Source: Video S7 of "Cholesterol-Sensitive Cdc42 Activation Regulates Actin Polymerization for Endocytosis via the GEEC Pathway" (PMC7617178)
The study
The authors study a clathrin- and dynamin-independent route by which cells take up GPI-anchored proteins and fluid (the GEEC pathway). They ask whether membrane cholesterol, the GTPase Cdc42 and actin have a role in it, imaging fluorescent proteins close to the plasma membrane of living cells.

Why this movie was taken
It looks at actin in the cell cortex under mild cholesterol removal. FRαTb cells (CHO cells expressing a GPI-anchored folate receptor) express actin-GFP at low level; the single grey channel is GFP. TIRF illumination (488 nm) shows only about the 100 nm nearest the coverslip, at 37°C. Cells are imaged before and after cholesterol depletion with methyl-β-cyclodextrin (2 mM); the legend also mentions cholesterol re-addition. The file opens with a title card, "ActinGFP"; the conditions probably follow one after another, but where each begins is not certain. The recording rate is not given for this movie with certainty (legend: 12 frames per second, displayed at 2). Scale bar 2 µm according to the legend. The legend text names GFP-Cdc42-L61, probably a copying error.

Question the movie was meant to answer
How does actin-GFP near the plasma membrane behave over time, and does this differ between cholesterol conditions?

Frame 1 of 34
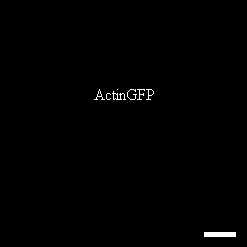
The system is the actin cortex on the underside of a CHO cell, the thin filament mesh that lies just beneath the plasma membrane where the cell rests on glass. Low-level actin-GFP joins the cell's own actin, so TIRF reports filaments and monomers within about 100 nm of that membrane: diffuse actin gives a haze, while local polymerisation should give brighter patches or fibres. In cells generally, Rho-family GTPases drive this assembly; Cdc42 does so through N-WASP and Arp2/3, and filaments turn over within seconds to minutes. These cells also carry a GPI-anchored folate receptor, cargo of the Cdc42-dependent GEEC pathway, where short-lived actin assembly could help bend or release carriers.

The experiment asks whether this cortical actin depends on membrane cholesterol. Methyl-β-cyclodextrin at 2 mM draws out part of the cholesterol, which could alter how Cdc42 or its regulators cycle on the membrane, and so where and for how long actin assembles. A general change in membrane tension or adhesion is another possible route.

The cell's state cannot be read yet, because this frame holds only the "ActinGFP" title. If the 2 µm bar applies, the field spans roughly 15 µm, probably part of one cell's footprint.

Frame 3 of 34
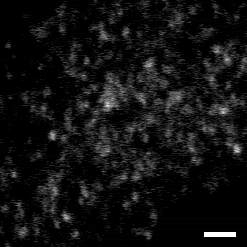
The cell's basal cortex holds its actin as many small, separate accumulations rather than as an even sheet or long stress fibres. Actin-GFP is concentrated in puncta about half a micron across and in fainter, irregular patches of 1–2 µm, separated by areas with little signal. This suggests that filaments are assembled or retained locally, probably as short branched networks built by Arp2/3 where activators such as Cdc42 and N-WASP gather. Some puncta could be endocytic sites, but clathrin-coated pits and small adhesions also recruit actin, and no cargo is labelled here.

Signal fades out beyond an irregular boundary at one corner, probably the cell margin or membrane lifted off the glass. Uneven membrane–glass distance could also produce some of the patchiness, and the weak label makes the faintest spots uncertain.

As the first view of the cell, this is a starting pattern, probably before cholesterol removal; it cannot yet show whether the patches turn over.

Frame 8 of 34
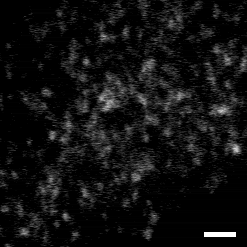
The cortex is holding its actin in place: most accumulations present at the start of the interval are still at the same sites. The broad central patch, the bright punctum near the cell margin and many smaller puncta neither drift nor disappear. Free actin monomers would diffuse out of such small spots in a fraction of a second, so the puncta are probably filament networks anchored to the membrane or to the deeper cortex, although a fixed membrane–glass contour could also keep some patches in place.

Within the patches, the brightest points shift and individual puncta dim and recover from frame to frame. Some subunit exchange may contribute, but with so little label this flicker cannot be told from noise, so it is not evidence of assembly or disassembly.

If the 12 frames per second applies, less than half a second has passed, too short to judge turnover over seconds. Nothing yet marks a response to cholesterol removal.

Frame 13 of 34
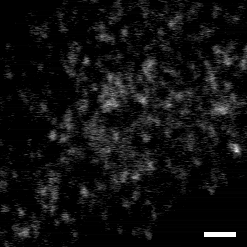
The cortex mostly keeps its actin network in place, but a few sites now lose actin and one gains it. A patch to one side of the large central accumulation weakens by about a third. A punctum near the cell margin fades and does not recover, and a faint site on the opposite side of the cell loses most of its signal within three frames. In the other direction, one edge of the central patch gains about a quarter more actin near the middle of the interval and keeps it, so the patch extends slightly. Local filament growth there, and disassembly or severing (for example by cofilin) at the fading sites, would fit.

The brightest marginal punctum persists and the total signal falls by only a few per cent, so uniform bleaching does not explain the losses. With so little label, however, bleaching or blinking of a few GFP molecules could dim a faint punctum, and a small axial movement of the membrane could raise or lower any site. A compact punctum beside the central patch dims and then brightens again, which is still within the flicker.

If the 12 frames per second applies, these changes take about 0.4 s, fast for dismantling a whole actin patch; partial loss, the optical causes above or a slower true recording rate would fit better. The pattern as a whole shows no shift that would suggest cholesterol removal.

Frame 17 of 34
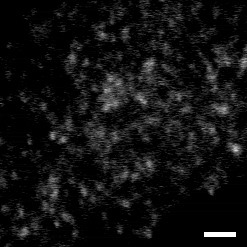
The cortex still keeps most of its actin in fixed accumulations: the central patch, the compact punctum beside it and the brightest punctum near the cell margin all stay at their sites. Their persistence again favours actin held in an anchored network, although a stable membrane–glass contour would look much the same.

Against this background, actin both leaves and joins individual sites. One small punctum between the central patch and the cell margin weakens early and stays weak, and another, beyond the compact punctum, loses its focus within a frame; both were dim. Meanwhile a row of puncta nearer the outer side of the cell fills in to a thin streak about 2.5 µm long in the last two frames, probably a short filament bundle that is growing or settling into the TIRF layer. Elsewhere a faint punctum appears within one frame at roughly two to three times its earlier signal and remains.

No site both builds up and then disperses, so these frames do not show a full endocytic actin cycle. None would be expected in so short a time: at GEEC-type sites in other work, F-actin begins to build about 9 s before scission (PMC5943408). Nor does a change across the whole cortex mark the start of cholesterol removal.

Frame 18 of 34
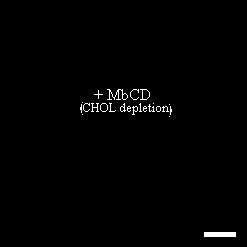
The cell now passes into the cholesterol-depleted condition: a title card, "+ MbCD (CHOL depletion)", replaces the cortex, so the absence of actin-GFP here is not a loss of actin. The earlier views can therefore be taken as the untreated state. There the total actin signal held within a few per cent, so the exposures themselves bleached little, and the few sites that faded or brightened belong to baseline behaviour in a cortex that otherwise held its actin in place.

Methyl-β-cyclodextrin takes cholesterol from the outer leaflet, typically over minutes, so the card probably hides a gap much longer than one frame interval, and the onset of any response is not recorded. Work on this pathway reports that cholesterol removal reduces Cdc42 recruitment and speeds its cycling at the membrane (PMC5943408), which would favour less Cdc42-driven actin assembly. In contrast, 30 min of methyl-β-cyclodextrin left total F-actin unchanged in CHO-K1 cells (PMC9096963), so an effect might be confined to the basal membrane or to a subset of sites. Changed adhesion, altered membrane–glass distance or bleaching during the gap could also shift both brightness and pattern.

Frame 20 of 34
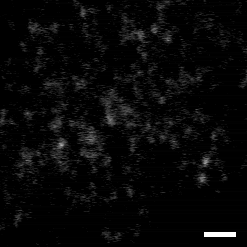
After cholesterol removal, the cortex holds much less actin-GFP near the glass: total signal is a little under half of the untreated level, and fewer bright puncta stand out. Mild depletion has not abolished local actin accumulation, however. Compact foci about half a micron across remain, including two neighbouring ones toward the empty corner, with dim, ragged patches of 1–2 µm near the centre.

The actin is also arranged differently. Apart from a patch again lying near the centre and a similar empty corner, the individual sites do not match those seen before, and no simple shift of the whole pattern brings them back into register. The area along the margin that was dotted with puncta now carries little actin. The structures seen here therefore cannot be called survivors of the untreated cortex: they may have formed during the gap, or the cell may have moved or a different stretch of membrane may be in view.

Reduced Cdc42-driven assembly would fit a dimmer, sparser cortex, but nothing here reports Cdc42. Membrane lifting from the glass would also dim the signal, as would bleaching if illumination continued during the gap, although the earlier exposures caused almost none. One view cannot reveal turnover.

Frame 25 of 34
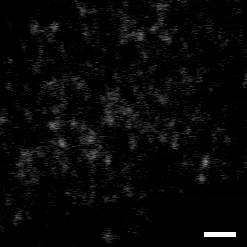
The cholesterol-depleted cortex holds its reduced actin at fixed sites over this interval. The central patch, the two neighbouring foci toward the empty corner and the compact focus on the opposite side all stay in place, so whatever retains actin there, whether filament networks or stable membrane contacts, still does so in low cholesterol.

One small site just beyond the patches beside the central accumulation gathers its diffuse actin into a more distinct punctum over several frames. This could be slight local assembly, or membrane settling closer to the glass, but the gain is not far above the flicker. The dimming of the central patch at the end is a single-frame change and shows no disassembly.

Some sites lose signal too: the outer of the two neighbouring foci drops by a fifth to a quarter, and a faint tail beside the compact focus fades by about half. The cortex is therefore not frozen in low cholesterol; small losses and gains continue around stable accumulations, as they did before depletion.

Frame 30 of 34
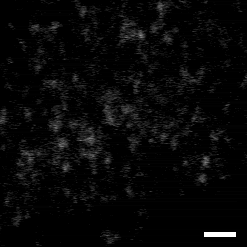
The cholesterol-depleted cortex now gains actin at one small site while its main accumulations stay where they were. A faint punctum below the compact focus, set apart from the paired patches, strengthens by about half and is distinct in most of these frames, not only the last ones. The gain is steady enough to suggest local filament assembly continuing in low cholesterol, although a small stretch of membrane settling closer to the glass would look the same, and no cargo or Cdc42 is labelled to tell whether it is an endocytic site.

The two neighbouring foci toward the empty corner, the central patch and the paired patches all persist, again favouring an anchored network or stable contacts with the glass. One end of the central patch gains actin signal for two frames and then falls back, which stays close to the flicker. The small punctum that earlier seemed to be assembling dims and partly recovers, so that gain is better read as fluctuation.

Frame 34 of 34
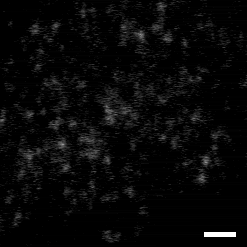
The cholesterol-depleted cortex keeps its actin at the established sites to the end of the recording: the central patch, the focus beside the paired patches and the two neighbouring foci toward the empty corner all persist. The punctum that strengthened below that focus holds its gain, at about twice the signal it had at the start of this condition, so it was a lasting local change rather than flicker. One of the paired patches loses its compact focus and becomes more diffuse, while its partner keeps its signal; partial filament loss could cause this, but the same patch has dipped and recovered before.

Overall, mild depletion leaves a dimmer, sparser cortex whose actin is still punctate and mostly stationary. Sites go on losing actin about as often as before depletion and at least as many gain it, so there is no sign that turnover has slowed. Lower actin near the membrane would fit weaker Cdc42-driven assembly, but a change in membrane–glass distance or in the membrane viewed is not excluded. No cholesterol re-addition segment appears, so this movie cannot show whether any effect is reversible.

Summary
The basal cortex of this CHO cell gathers actin into puncta about half a micron across and ragged 1–2 µm patches, with no evident stress fibres. In cells generally, Cdc42, acting through N-WASP and Arp2/3, can build such local networks while severing and depolymerisation dismantle them; neither activity is labelled here.

Before depletion (frames 3–17, about 1.2 s if 12 frames per second applies), most accumulations stay at fixed sites, consistent with anchored filaments. A few weaken, including a patch beside the central accumulation and a marginal punctum by frame 13. Others gain: one edge of the central patch from frame 11, a faint punctum from frame 14 and a thin streak about 2.5 µm long in frames 16–17. After methyl-β-cyclodextrin (cards at frames 18–19; frames 20–34, similar duration), actin signal is a little under half of its earlier level and the puncta sit at different places. Within this condition the new sites are again mostly stationary, and one faint punctum doubles between frames 20–23 and 29–34. Signal hardly falls within either condition, so bleaching during the recorded exposures does not explain the drop, but bleaching in the gap, altered membrane–glass distance or a changed view could contribute. The response itself falls within the unrecorded gap.

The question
The movie answers fairly well for actin behaviour and only partly for cholesterol dependence. Over about a second, cortical actin is patchy and mostly stationary in both conditions, with a few sites slowly losing or gaining actin. Turnover shows no clear difference: of the 100 brightest sites in each condition, 13 lost more than a quarter of their signal before depletion and 13 after; 4 and 15 gained more than a third, where noise alone would give about 1 and 4. What differs is the amount and placement of actin near the glass, dimmer and sparser after depletion. Less Cdc42-driven assembly would fit, since cholesterol removal is reported to reduce Cdc42 recruitment and speed its cycling (PMC5943408), but total F-actin was unchanged by 30 min of methyl-β-cyclodextrin in CHO-K1 cells (PMC9096963), and one recording without a vehicle control cannot decide. F-actin at GEEC-type sites starts to build about 9 s before scission (PMC5943408), so segments this short could not contain a whole cycle. The recording rate is uncertain, no re-addition segment appears, and Cdc42 is not imaged.

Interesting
1. None of the fine actin pattern can be matched across the gap, even allowing for a shift of the field by up to about 4 µm, although within each condition it is almost fully retained. In the companion PH-domain and dynamin recordings the pattern stays in register across the same kind of gap, and PH-domain signal falls by only about 15%. The cortex may have remodelled during depletion, or the cell moved or another region was imaged. The mismatch is fairly certain, its cause is not. Continuous imaging with a membrane reference and a vehicle control would separate these.

2. Two foci about 1 µm apart stay near the cell margin throughout the depleted segment (frames 20–34). They could be small adhesions or long-lived actin structures that need little cholesterol. Their persistence is fairly certain, their identity is not. Paxillin and Arp2/3 co-imaging would test this.

3. Single sites change lastingly in both conditions while their neighbours stay constant, by more than frame noise allows. Local filament assembly and loss would explain this, but so would small membrane movements or, for dim sites, bleaching of a few GFP molecules; confidence is moderate for the changes and low for the cause. FRAP with a membrane reference over tens of seconds, with and without an Arp2/3 inhibitor, would measure real turnover.

